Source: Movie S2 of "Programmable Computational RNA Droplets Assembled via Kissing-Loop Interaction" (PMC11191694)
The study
The authors build condensates from synthetic RNA, with no cells present. The building block is a branched motif of six RNA strands. Four branches end in kissing loops, which link motifs to one another; two further double-stranded arms each carry a toehold for one microRNA (m1 or m2), where strand displacement can start. They test how condensates respond to different microRNA inputs.

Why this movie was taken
It is one of a set with different inputs (m1 and m2 together, m1 only, m2 only, buffer, unrelated microRNAs). Here the input is m1 (hsa-miR-1307-3p) only. Green is SYBR Gold, a nucleic acid dye, so it shows where RNA is. Single-panel confocal imaging at 30 °C on BSA-treated glass under mineral oil. Printed clock from 0 to 1 h, about 5 min between distinct frames (estimated from their number). Whether clock zero is the moment of addition is not stated. Scale bar 50 µm.

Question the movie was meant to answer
Do the shape, brightness or distribution of the RNA condensates change over time with m1 alone, and if so, how?

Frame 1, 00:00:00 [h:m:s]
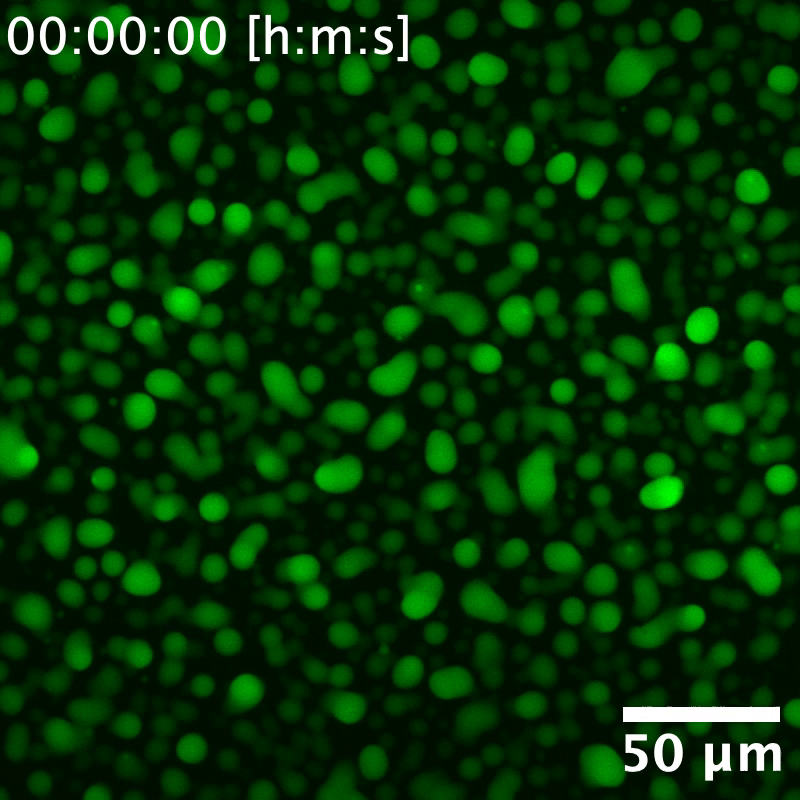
The scene is a field of synthetic RNA condensates, with no cells. Each building block is six RNA strands paired into a branched motif, and four of its branches end in kissing loops that base-pair with loops on neighbouring motifs. Many weak, reversible contacts of this kind hold the RNA in a dense phase that can still rearrange. The two remaining arms are the sensors: m1 or m2 can bind its toehold and displace a paired strand. Having one sensor for each microRNA suggests that a motif must probably lose both arms to come apart, so m1 alone tests whether opening one is enough to loosen the network.

For now the network is intact. SYBR Gold fills compact, smooth-edged bodies, mostly about 5–20 µm across, while the medium between them is nearly dark, so most of the stained RNA is in the dense phase. Many condensates are round, as surface tension would make them, but others are bean-shaped or paired at a neck, probably droplets caught in slow coalescence, though sticking to the glass could also hold such shapes. Their interiors look even, with no holes. Dim, blurred bodies probably lie out of focus, so brightness differences need not mean different RNA density. Whether m1 has already begun to act cannot be told from one frame.

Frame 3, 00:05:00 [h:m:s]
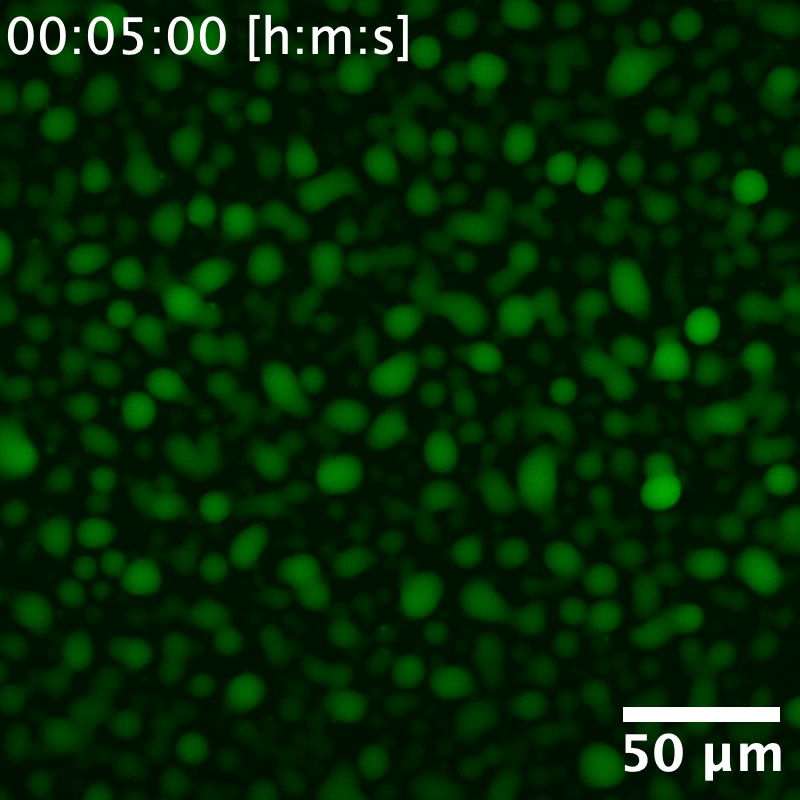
The condensates are behaving as liquids: neighbours fuse and their outlines relax, so the kissing-loop contacts must be breaking and re-forming within minutes. In the lower half of the field, a two-lobed body has become one smooth ellipse, and a bright bud at the edge of a larger body has been absorbed. Elsewhere, touching neighbours have joined at broad necks, and several oval droplets have become nearly round. This supports the earlier coalescence reading, though elongated bodies that barely changed may be held by the glass or be relaxing more slowly.

SYBR Gold signal inside a typical droplet has dropped by a little under 40%, yet the bodies keep their places and isolated ones keep their footprint to within a few percent, and the medium stays dark. I see no dissolution and no hollow interiors. In the movie listed as the buffer control, droplets also fuse and dim by about 30% over the same 5 min, so most of this change does not need m1. Dilution or redistribution of the dye, or a focus shift (edges look softer), are likelier common causes. Some extra loss through m1 cannot be excluded from one field of each.

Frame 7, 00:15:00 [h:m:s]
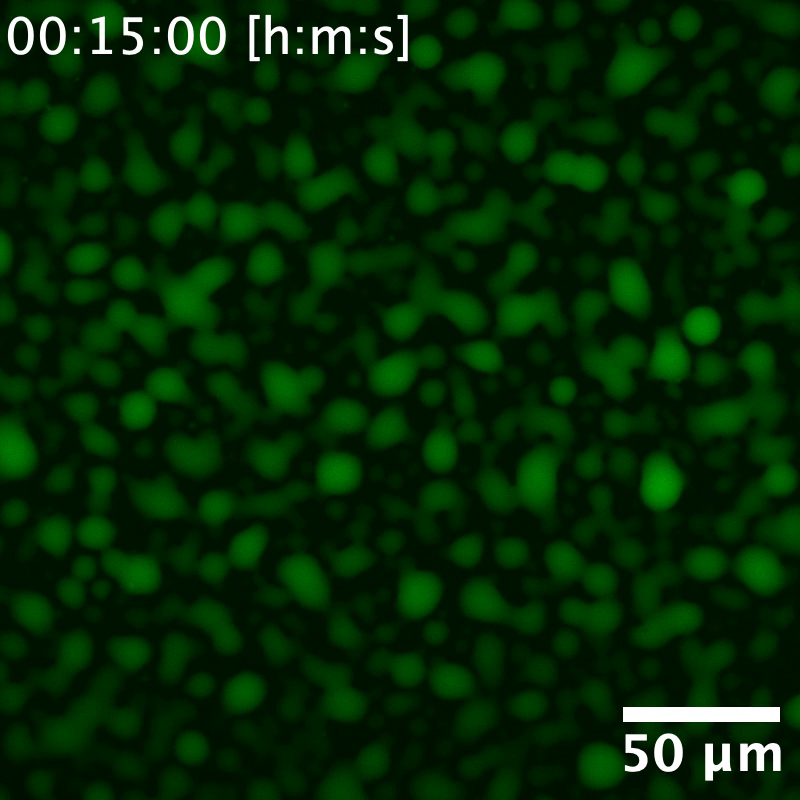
The RNA network is still intact and flowing, and coalescence has spread through the field. Two bright spheres in the upper right, barely touching at 5 min, are joined at a cleft by 10 min and share a broad neck by 15 min. A bright droplet with a dimmer bud becomes pear-shaped, then a nearly even ellipse about 16 µm long. Surface tension is probably pulling the RNA together as kissing loops exchange partners. Relaxation over minutes at this size points to a viscous liquid, with drag from the glass perhaps adding to the delay.

Elsewhere, junctions form faster than shapes can round up, leaving three-lobed and branched bodies. Many gaps close with little movement of the droplets, because their footprints widen: isolated droplets cover about 10% more area than at 5 min. The condensates are probably spreading on the glass or swelling slightly, though blur from a focus change could add to this. The buffer movie shows the same widening, so it does not need m1.

SYBR Gold signal falls a little further in many condensates, but an isolated droplet's summed signal stays nearly constant. This second dimming therefore fits RNA spread over a wider area better than RNA lost. The medium stays dark and no major body disappears, so m1 alone has not produced visible dissolution.

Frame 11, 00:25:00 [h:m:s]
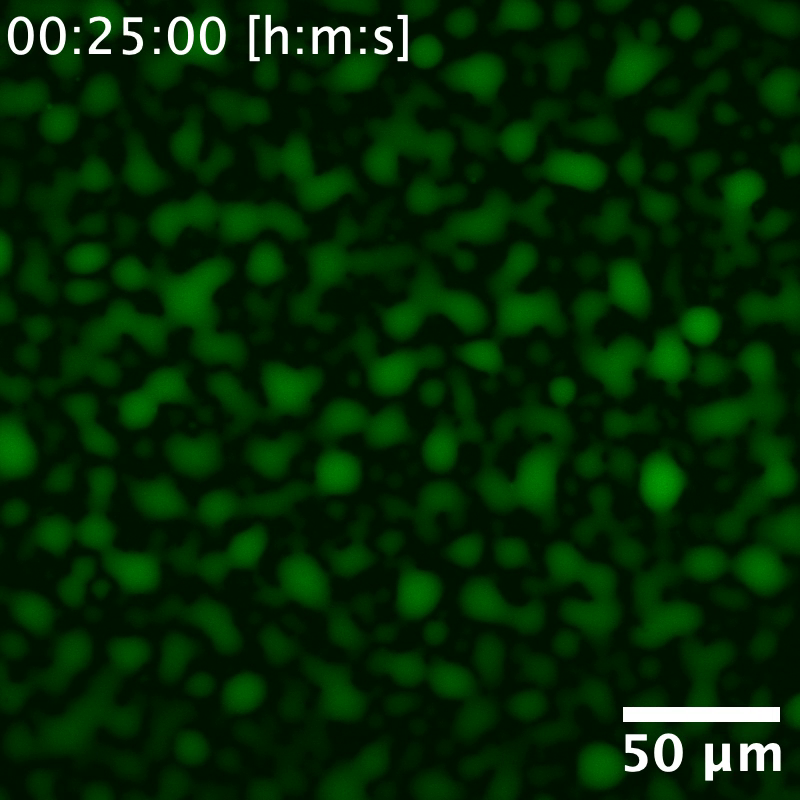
The RNA condensates keep fusing, but joining outpaces rounding, so the dense phase is becoming a set of linked, elongated bodies. The upper-right pair that shared a neck at 15 min shows the full course: its waist has mostly filled by 20 min and is nearly gone by 25 min, leaving a smooth capsule about 20 µm long. Kissing loops are therefore still exchanging partners. In the left half, two rounded droplets join into a dumbbell and other neighbours form a wavy chain, while many three-lobed bodies barely change, probably because glass contact or viscosity holds them.

A small isolated droplet near the centre-right stays round and almost the same size, while other isolated droplets have widened by only about another 5%. The widening is therefore slowing and uneven, which fits local spreading on the glass better than uniform swelling. An isolated droplet's summed signal is also steady, which argues against gradual dissolution.

SYBR Gold dims only slightly and the medium stays dark. m1 may have opened its arm, which this dye cannot report, but the motifs still hold together.

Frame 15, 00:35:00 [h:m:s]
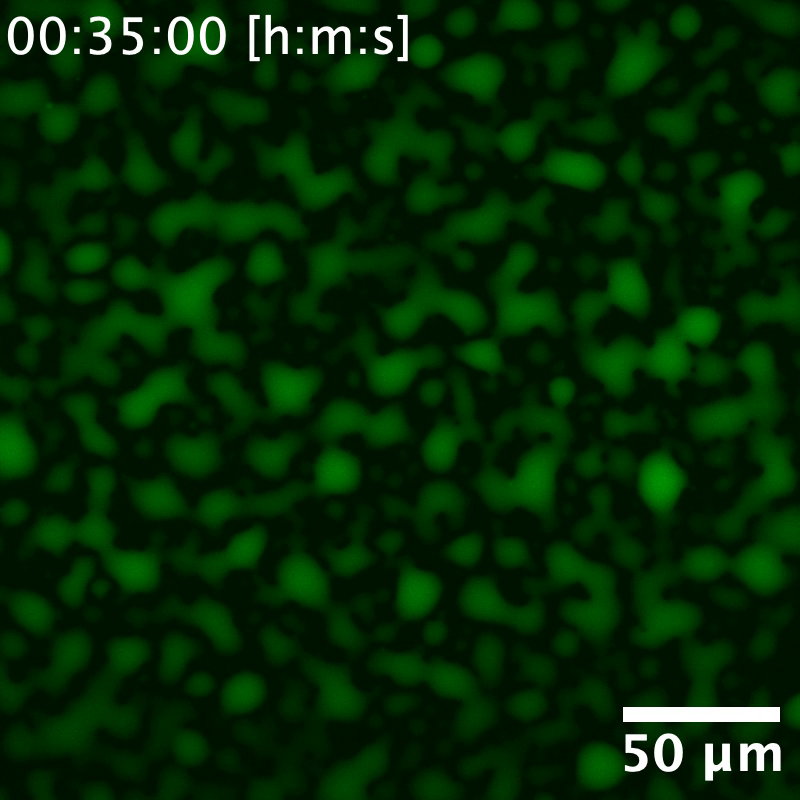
The RNA condensates are still fusing, though more slowly and mainly at points of contact, so the kissing-loop network remains both intact and exchangeable 10 min on. In the right half, a bright sphere barely touching its neighbour at 25 min has a broad neck by 35 min, extending a chain of joined bodies. In the left half, the dumbbell has filled its waist to become a smooth bean, and the wavy chain above it is now a more even band.

Full rounding lags behind. The upper-right capsule keeps nearly the same length after losing its waist. Sharply curved necks are strongly driven to fill, whereas a gently curved capsule has less drive, and its edges are probably pinned to the glass.

The small droplet I used as an isolated reference now tapers toward the body below it, so it is a weaker control from here on. SYBR Gold signal is nearly steady and the medium stays dark, so m1 alone still shows no visible dissolution.

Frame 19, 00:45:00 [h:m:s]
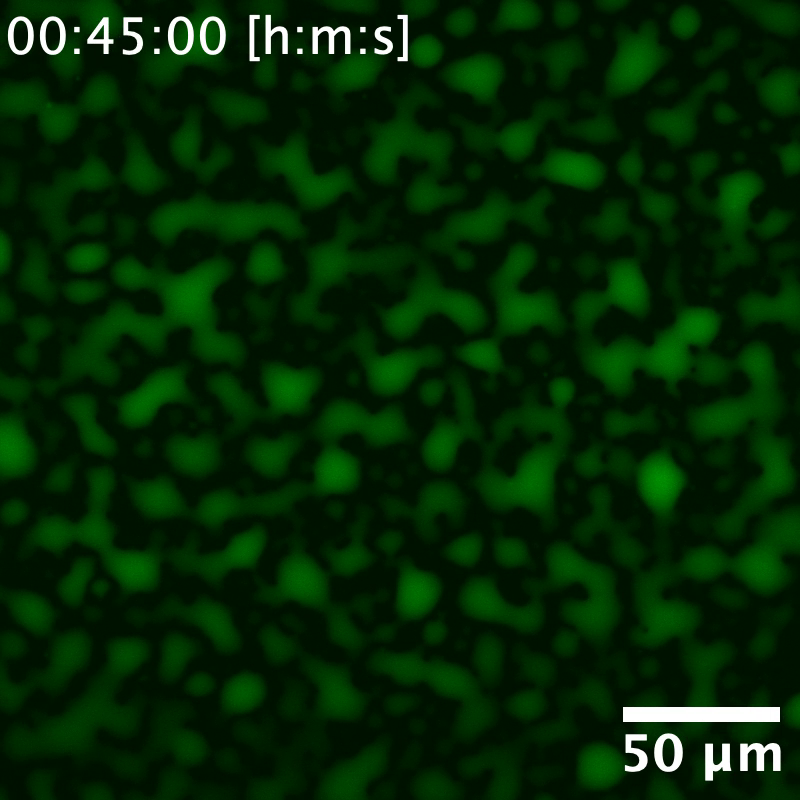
The RNA condensates are close to a standstill in shape, and the remaining flow shows at only a few junctions. In the right half, the bright sphere that had a broad neck at 35 min is pulled further into its chain. The neck thickens by 40 min and is nearly as wide as the sphere by 45 min, so kissing loops there can still exchange partners. An older contact also still flows: a bright droplet near the right edge, long joined to the dimmer body below it, lengthens toward that body and broadens their neck. In the lower half, a lumpy chain evens into a smoother band, and the small droplet near the centre-right is linked to the body below by a tapering bridge.

Most three-lobed bodies and the upper-right capsule barely change. Because some necks, new and old, still fill, the RNA has probably not set into a gel throughout; contact with the glass more likely holds the other shapes, though local stiffening is possible.

SYBR Gold signal is nearly steady and the medium stays dark, so m1 alone still causes no visible dissolution.

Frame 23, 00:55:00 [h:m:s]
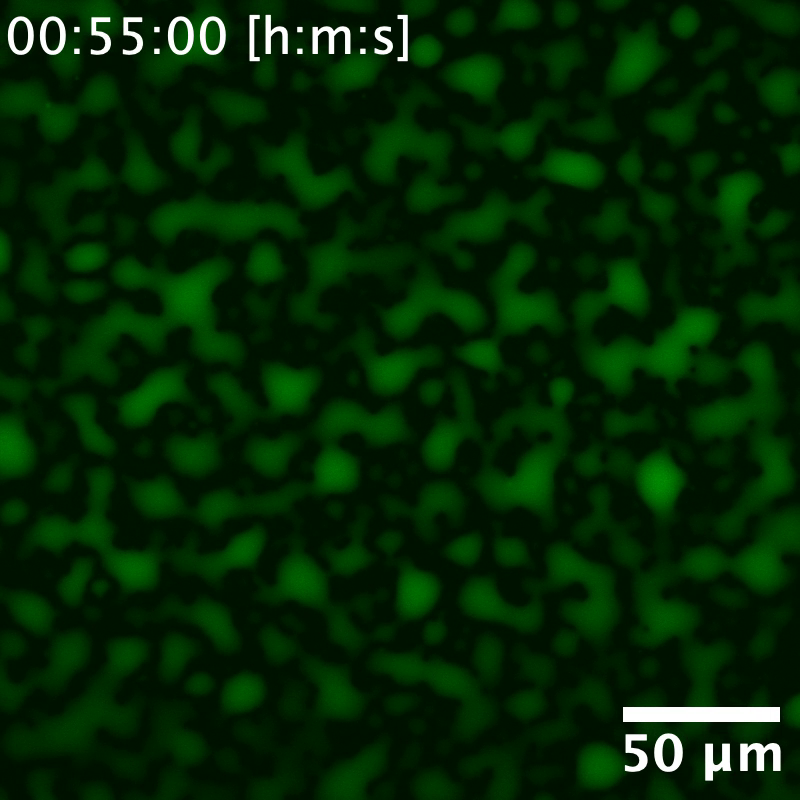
The RNA condensates have almost stopped changing shape, and the clearest remaining flow is at two places in the right half. In the chain, the bright sphere that joined last loses more of its waist by 50 min, and by 55 min sphere and neighbour form one nearly straight-sided lobe. Near the right edge, the bright droplet keeps lengthening slowly into the body below it. Kissing loops in both must still be exchanging partners, so these parts of the network are a slow liquid. Filling slows as the neck's curvature flattens, as expected when surface tension drives it.

The three-lobed bodies, the upper-right capsule and the small droplet with its tapering bridge hardly change, which fits pinning to the glass but does not exclude local stiffening.

SYBR Gold signal is nearly steady, the medium stays dark and no interiors hollow out, so the dense phase persists with m1 alone. That contrasts with the movie listed as m1 plus m2, where condensates are dim and hollow by 15 min and almost gone by 25 min. The difference fits a motif needing both arms opened to come apart, but m1 binding itself is not visible here.

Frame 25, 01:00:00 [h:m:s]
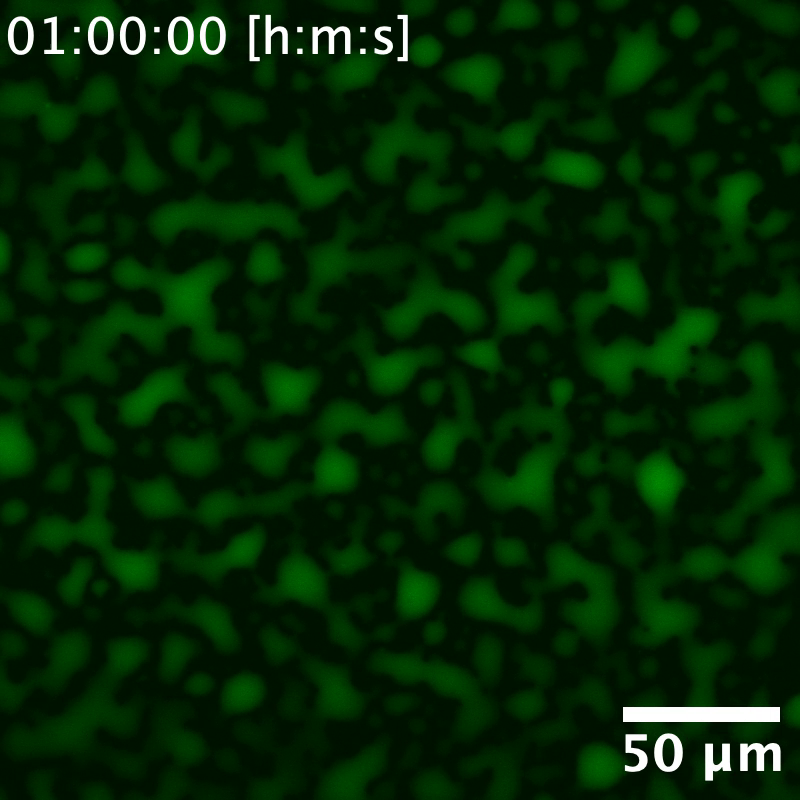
The RNA condensates hold their shapes over this last interval, with no new fusion or breakup that I can see. The chain in the right half, one of the last places with obvious flow, is almost unchanged. Even a waist between two droplets near the lower right edge, which had been filling slowly, stays narrow, though its tight curvature should favour filling. Drag or pinning at the glass probably resists flow there, but local stiffening of the kissing-loop network is just as possible.

SYBR Gold signal falls by only a few percent and the medium remains dark, so the dense phase lasts to the end of the hour. Over the movie, m1 alone accompanies fusion into linked bodies and mostly early dimming, but no dissolution and no hollowing. The movies listed as buffer and as unrelated microRNAs also show fusion, early dimming and arrest in linked shapes, so none of these changes can be credited to m1. That fits one opened arm leaving the motifs connected, yet m1 that never bound would look the same.

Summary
This cell-free system is a dense phase of branched RNA motifs held together by reversible kissing loops. Each motif also carries two sensor arms, one each for m1 and m2. At 0 min, the RNA forms compact, mostly rounded condensates in a nearly dark medium. In the first 5 min a typical droplet loses a little under 40% of its SYBR Gold signal with almost no change in footprint. By 15 min, many neighbours have fused. Some necks fill within about 15 min: the upper-right pair is joined by 10 min and is a smooth capsule by 25–35 min. Others take more than 30 min or never fill. Loops must therefore be exchanging partners while the network stays connected, as in a viscous liquid.

From 15 to 35 min, joining outpaces rounding, leaving linked, multilobed bodies. By 45 min flow is limited to a few junctions, such as the chain in the right half and a droplet near the right edge, and by 60 min it has nearly stopped. Glass contact or local stiffening probably holds these shapes. The dense phase lasts throughout, which fits a motif that stays connected with one arm opened, although m1 binding itself is not visible.

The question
Yes, all three change, but probably not because of m1. Shape and distribution shift from separate, rounded droplets (0 min) to partly fused bodies (15 min) and linked, irregular ones (35 min), with little change from 45 to 60 min; the count of separate bodies falls by about half. Brightness falls mainly in the first 5 min, slightly more by 15 min, then only slowly. I see no dissolution or hollowing, and the medium stays dark.

The other movies, named from file order, help to separate causes. Condensates in buffer or with unrelated microRNAs fuse to a similar extent and also dim early. A typical droplet ends with about 58% and 43% of its starting signal there, against 47% here. With m1 plus m2, they hollow by 15 min and are almost gone by 25 min. So m1 alone looks like a control within this field-to-field spread, and the full response needs more than m1. Whether m1 bound at all remains open.

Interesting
1. Droplets spread as well as fuse. Isolated ones cover about 20% more area by 25 min, while their summed signal stays near its 5 min value. One near the centre, round at 0 min, is tapered by 15 min and nearly triangular by 35 min. Wetting of the glass or pull from neighbours may cause this, and swelling or focus could mimic the widening. Buffer droplets widen too, so m1 is not needed. Side views of other kissing-loop RNA droplets showed no significant wetting (PMC11289419), so confidence is moderate. Z-stacks and other coatings would test it.

2. Coalescence stalls while the bodies are still irregular. Pinning seems likelier than gelation, because some necks still fill late, but one waist stays narrow at 60 min. Confidence is moderate. FRAP at early and late times, and fusion of suspended droplets, would separate the two.

3. The two single inputs do not look alike. In the movie listed as m2 only, condensates fill with dark holes from about 25 min and a typical droplet keeps about 15% of its starting signal at 60 min, though dim bodies remain. DNA nanostar droplets form similar vacuoles when enzymes cut their motifs (PMC10275875), so one sensor arm may be less tightly controlled than the other. Confidence is low: there is one field per input and the labels are inferred. Replicates with confirmed inputs, and labelled m1 and m2, would test it.

